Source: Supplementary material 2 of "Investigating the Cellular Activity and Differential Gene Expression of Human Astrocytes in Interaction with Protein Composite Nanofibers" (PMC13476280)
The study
The authors electrospin nanofibers from polycaprolactone (PCL), alone or with collagen (CO) and/or soy protein isolate (SPI), as random or aligned mats. They culture human fetal astrocytes on them and examine viability, cell cycle, marker staining, migration and gene expression.

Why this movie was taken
It is one of four example recordings from the migration assay (SPI/PCL or CO/SPI/PCL, each random or aligned). The caption says random CO/SPI/PCL fibers, but the match between file and caption is unsure, so fiber arrangement and composition should be treated as unconfirmed. Cells grew on the fibers for two days, then were labeled live with wheat germ agglutinin-Alexa Fluor 488, a cell-surface glycan stain, shown here in grayscale. The fibers are not labeled. Colored dots and lines are tracking overlays added in ImageJ, one color per tracked cell, though colors may be reused; not every cell is tracked. Single widefield fluorescence panel at 37 °C; images every 5 min for about 3 h (36 frames). No clock or scale bar is printed.

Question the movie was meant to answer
How do the astrocytes move on this nanofiber substrate, in what directions and how far?

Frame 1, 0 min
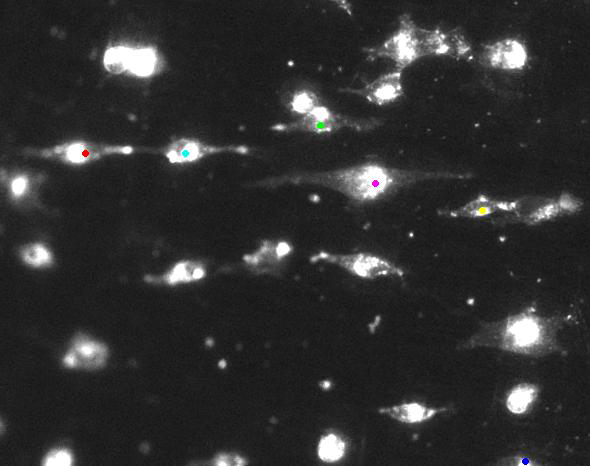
These are human fetal astrocytes two days after seeding on an unlabeled nanofiber mat. Wheat germ agglutinin binds sialic acid and N-acetylglucosamine on their surface glycoproteins, so it outlines cell bodies and processes; in live cells the bound lectin is also taken up, which probably explains the bright grains packed around many cell centers.

Astrocytes on fibers generally move by gripping them through integrins, extending an actin-driven process, then pulling the cell body forward with actomyosin while the rear lets go. Fibers can steer this by contact guidance, because adhesions and processes grow most easily along them. The experiment follows individual cell bodies to ask how far and in which directions this cycle carries them.

At the start, many attached cells are spindle-shaped, with thin processes from opposite ends lying close to one common axis; two tracked cells sit in tandem on the same line, and another tracked cell has especially long tapering arms. That shared polarity suggests local guidance by parallel fibers, which fits poorly with the random mat in the uncertain caption. Other cells are broader or clustered, and several are round without processes, perhaps weakly attached, dividing or dying. The bipolar cells show a likely axis of travel, but which end will lead cannot yet be told.

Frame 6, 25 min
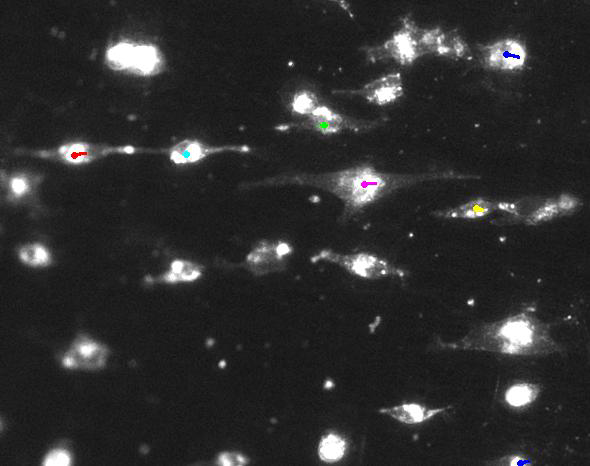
Several astrocytes are choosing a front, and process growth outpaces body movement. The broad, untracked cell near the lower right shows this best: the process on its left side lengthens over the first minutes and ends in a widened, brighter tip, while the cell body follows only a little. Actin assembly with new adhesions probably drives that tip, with actomyosin pulling the body later. The yellow-tracked cell likewise extends its left process and creeps after it.

The magenta-tracked cell shifts its body left, about half of it within the first 10 min, before its marker moves. Its right arm stays extended and even lengthens slightly, so the rear has not released. Two attached ends may be pulling against each other, which would slow net travel. The same cell also puts out a faint third process from its lower side within 5-10 min, across the axis of its long arms.

The tandem pair stays almost in place. The red track overstates movement, since its first mark sat off-center on the body; the newly tracked round cell's short jump similarly looks like marker placement. Body advances so far follow the shared axis, consistent with contact guidance.

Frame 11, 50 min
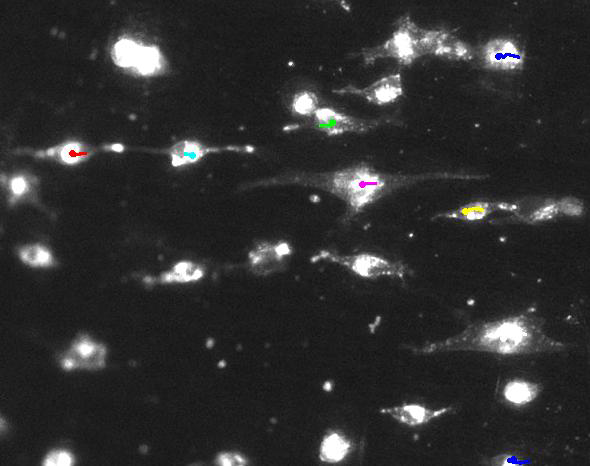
The broad, untracked astrocyte now brings its body up behind the front. Its left process advances quickly for the first 5-10 min, then slows while the bright central mass keeps creeping after it. The rear stays attached and draws out into a thin tail, so actomyosin is probably pulling the body forward before the rear adhesions release.

The green-tracked cell shifts right as a whole: its right process extends, its body follows, and its left end moves up too, suggesting that its rear is letting go. The left-moving and right-moving cells share one axis. Guidance seems to set that axis, while each cell's own polarity picks the direction.

In the tandem pair, the red-tracked body moves left by about a third of its width, its main step so far. A bright swelling on its right process travels left with it, and the gap between them barely closes. The cell thus seems to shift as one mechanical unit, with little sign of process retraction or independent cargo transport. Its partner extends its process slightly right. The magenta-tracked body creeps a little further left while its right arm lengthens, still consistent with two anchored ends, and its off-axis lower process also grows. The yellow track overstates its body's small advance.

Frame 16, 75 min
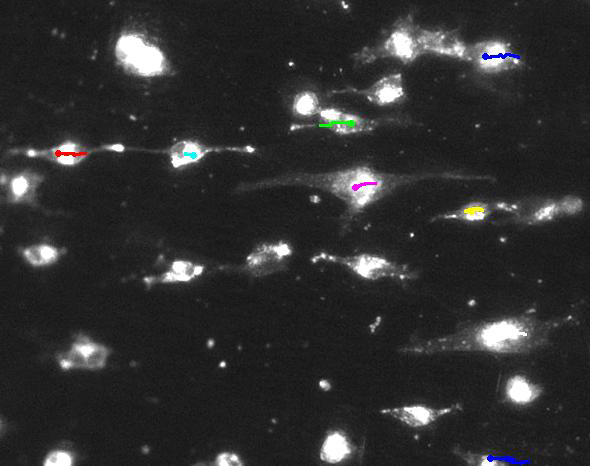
Migration is now steady in a few astrocytes and stalled in others, so the tracks diverge mainly because of differences in persistence. The green-tracked cell keeps moving right with its front, body and trailing end all advancing, as expected when new adhesion and rear release stay coupled. The blue-tracked cell at the bottom edge travels farthest, leftward, behind a short leading process. The upper blue-tracked cell also moves left and nearly meets the neighbouring cluster, so marker placement no longer explains its track.

The broad astrocyte, now tracked, extends its left front again as its body creeps after it. Its lower rear tail shortens while a thin upper strand remains, suggesting that rear adhesions release piecemeal.

The red-tracked body only creeps left, less than its marker suggests, but a second bright swelling leaves the body and runs out along its left process, covering nearly a body width. Outward cargo transport or a travelling bulge of membrane and cytoplasm could produce this. The right-hand swelling holds position. The magenta-tracked cell again lengthens its right arm with little body travel, and its off-axis lower process extends further, so this cell is now held in three directions. The cyan- and yellow-tracked bodies stall.

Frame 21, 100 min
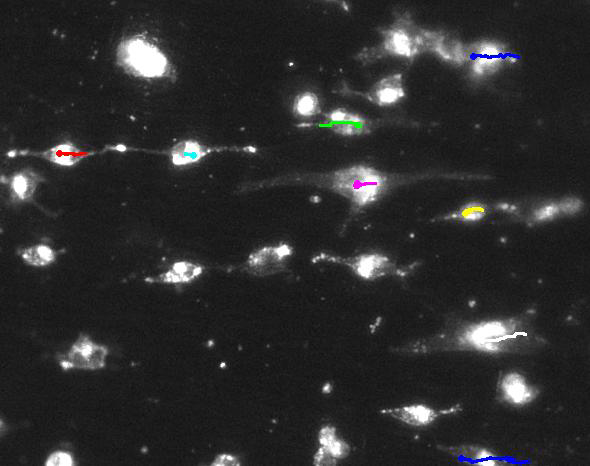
The broad astrocyte keeps crawling left and now frees more of its rear. Its front extends slightly, its body follows, and the upper rear strand shortens. The faint spots beyond the retreating edge were there before the strand withdrew, so they cannot be read as membrane freshly left behind. Faint, short-lived sheets also appear on its upper left side around 90-95 min, so this cell is probing off its main axis. The green-tracked cell still moves right but more slowly, while its trailing process shortens and thins.

In the red-tracked cell, the bright swelling on the left process continues outward, mostly by 90 min, while the body barely advances. The right-hand swelling now also edges away from the body, toward the partner cell. Both sides lengthening around a nearly still body fits outward process growth or transport better than pulling the cell forward. The magenta-tracked cell's right arm stops lengthening and its body stalls, with its lower process now drawn into a thin thread.

The lower blue-tracked cell extends its leading process, but its latest marker sits ahead of the bright body, so the track overstates body migration here.

An untracked round cell at the bottom edge becomes lobed around 85-90 min. Apoptotic blebbing or division could explain this; without a DNA label, neither is established.

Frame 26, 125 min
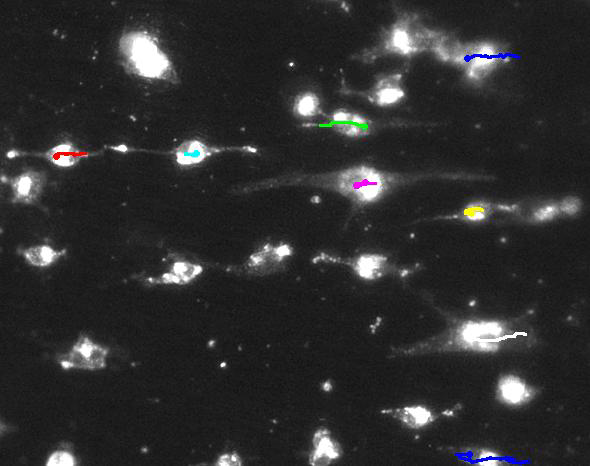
The broad astrocyte now splits its leading effort. A second process emerges obliquely from its upper left side: a stub at 105-110 min, then a long thin reach toward the neighbouring bipolar cell at 115 min. It is much fainter at 120 min and long again at 125 min, so it probes in bursts. Its original left front gains little ground and the body creeps only slightly left. Two protrusions probably share the actin machinery and pull in different directions, which could slow migration. The branch departs from the shared axis but runs roughly beside a very faint oblique strand that lay between the two cells before it grew. That strand, perhaps a crossing fiber or a thin cell process, may have guided it; contact is not established.

The tandem pair moves further apart as the cyan-tracked body steps right, away from its stationary red-tracked partner. The upper blue-tracked cell continues left until its edge meets the cluster, though defocus hides the boundary.

The yellow-tracked cell lengthens its thin left process while its body stays put, and the magenta-tracked body edges back right. The green-tracked cell creeps right. The lower blue track's reversal is mostly marker relocation.

The lobed untracked cell draws its lobes together but stays irregular, with no fragments or separated daughters in view. That weakens both apoptotic breakup and completed division; temporary blebbing or shape change fits better.

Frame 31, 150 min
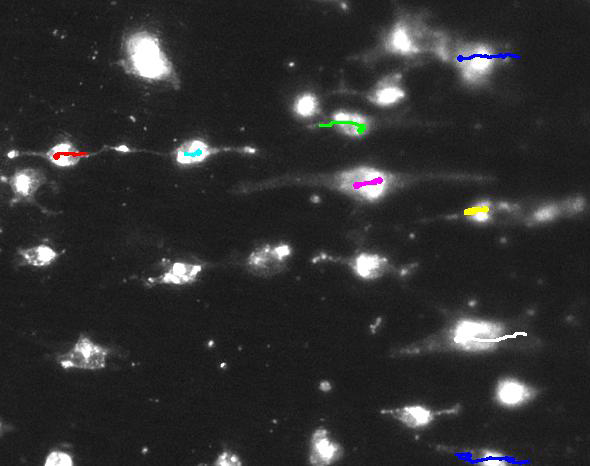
The broad astrocyte appears to settle its competition between two fronts by withdrawing the newer one. The oblique branch shortens and widens into a stub by about 135 min, leaving at most a faint strand, while the original left process keeps its reach and the body creeps slightly left. The branch was probably a weakly anchored exploratory protrusion, and its loss returns the cell to the shared axis. Some faint ends are blurred by focus drift, but the early shortening precedes most of it.

The magenta-tracked cell loses an off-axis process too: its lower thread shortens and fades to a trace by 150 min, though blur may hide a remnant, while both long axial arms persist. Its body shifts only slightly right, less than its marker suggests. Losing a sideways anchor while keeping the axial ones would leave this cell's tension along the shared axis.

The yellow-tracked body now edges right, opposite to its long left process, so that process is not acting as an effective front; pull from the other end or relaxing tension could explain this. The lower blue-tracked cell shows a longer left process without leftward body travel, and the green-tracked cell nearly stalls. The tandem pair holds its new, wider spacing, as firmly anchored cells would.

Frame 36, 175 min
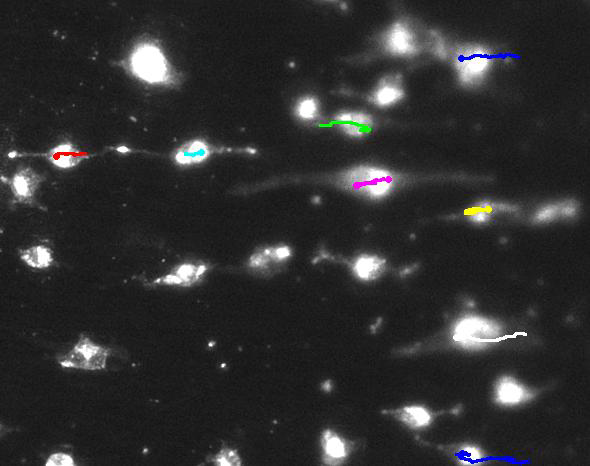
The lower blue-tracked astrocyte converts earlier protrusion into travel: its body moves left along its extended process, mostly by about 160 min, then slows. This fits a pause followed by actomyosin-driven pulling against an anchored front. The marker now lies on the body, so the lead that the track claimed early has largely been made good.

The magenta-tracked body edges right while both arm ends hold nearly still, as expected if uneven tension moves the body between two anchors; its lower process is no longer visible. The green-tracked cell barely creeps right; the broad, upper blue-tracked and tandem cells essentially stall.

Near the left edge, two untracked cells draw in thin processes and one of them becomes rounder, suggesting local adhesion loss. The large cell near the upper left, which began as two touching bodies, gathers into one compact mass and its center shifts slightly across the common axis.

By the end, bipolar astrocytes have moved mainly along one axis, in either direction and intermittently. The mat's own faint background texture also runs within about 10 degrees of that axis. Together these favor guidance by roughly parallel fibers, although the fibers are unlabeled and the caption's random mat remains unconfirmed.

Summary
Astrocytes on fibers move by extending an actin-driven process, anchoring it, pulling the body forward with actomyosin and releasing the rear. Here wheat germ agglutinin shows only the cell surface and internalized label, so this machinery is inferred.

Many cells were already bipolar along one shared axis at 0 min. By 25 min, processes were lengthening faster than bodies moved. From 25 to 100 min, the broad (white-tracked) astrocyte crawled left and freed its rear piecemeal, while the green-tracked cell advanced right. Both blue-tracked cells moved left. The magenta-tracked cell shifted left, stalled, then returned right between two extended arms, probably because both ends stayed anchored. The tandem pair moved slowly apart by about two-thirds of a body width: the red-tracked cell stepped left mainly at 25-50 min and crept until about 100 min, and the cyan-tracked cell stepped right mainly in the first 25 min and at 100-125 min.

The broad cell grew a second, oblique front at 105-125 min and withdrew it by about 135 min. Most cells had slowed by 150 min, but the lower blue-tracked cell made a late advance, mostly by 160 min. Net migration probably depended on coupling protrusion to rear release, not on protrusion alone.

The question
The movie answers this partly. Comparing 0, 50, 100 and 175 min, tracked astrocytes move mainly along one axis, in either direction: the broad, red- and both blue-tracked cells go left, the green- and, slightly, the cyan-tracked cells right. Sharp debris shifts by only about a twentieth of a body width, so stage drift does not explain this.

The broad cell travels a little over one bright-body width in three hours. The lower blue-tracked cell covers a similar distance, about two of its own visible widths, though the field edge cuts it off. The upper blue- and green-tracked cells cover about one width, the red-tracked cell about half and the cyan-tracked cell about a fifth; the magenta- and yellow-tracked cells reverse and end near their starts. Several marker jumps do not match body movement.

Averaging the frames brings out a faint, fixed background texture running within about 10 degrees of the cells' axis, probably the mat itself. The companion movie captioned aligned CO/SPI/PCL has a similar, stronger texture; the one captioned random SPI/PCL has no clear common direction. Aligned fibers therefore fit this movie better than its random caption. In rodent cortical cultures, astrocytes likewise extend along aligned PCL fibers (PMC11946388). Missing scale, imprecise markers, few tracks and unlabeled fibers still prevent absolute distances or proof of guidance.

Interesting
1. Off-axis processes seem short-lived. The broad cell's oblique branch came and went within about 30 min, and the magenta-tracked cell's downward process grew from 5-10 min, reached farthest at about 75-100 min and was gone from view by 160 min, while its long axial arms persisted. Adhesions may mature better along fibers. The broad cell's branch also ran beside a very faint oblique strand present from the start, so a crossing fiber or thin cell process may guide such probes. Confidence is moderate; late defocus could hide thin processes. Test with labeled fibers and live paxillin on random and aligned mats.

2. A thin strand with a bright bead spans the tandem pair. The bead moved left with the red-tracked body at 25-50 min, then edged back toward the partner from about 75 to 130 min as the pair separated. That makes a fixed adhesion site less likely and fits a swelling carried on a shared or stretched process, slow cargo, or a midbody remnant between sister cells. The strand is clear, its identity unknown. Test with tubulin and midbody staining, earlier imaging and laser cutting.

3. Two touching round bodies near the upper left share one outline by about 100 min, with a dimmer lobe persisting to about 150 min. Stacking, engulfment, failed division or fusion could explain this. The merged outline is clear, the cause uncertain. Test with a DNA label, two-color membrane mixing and confocal stacks.

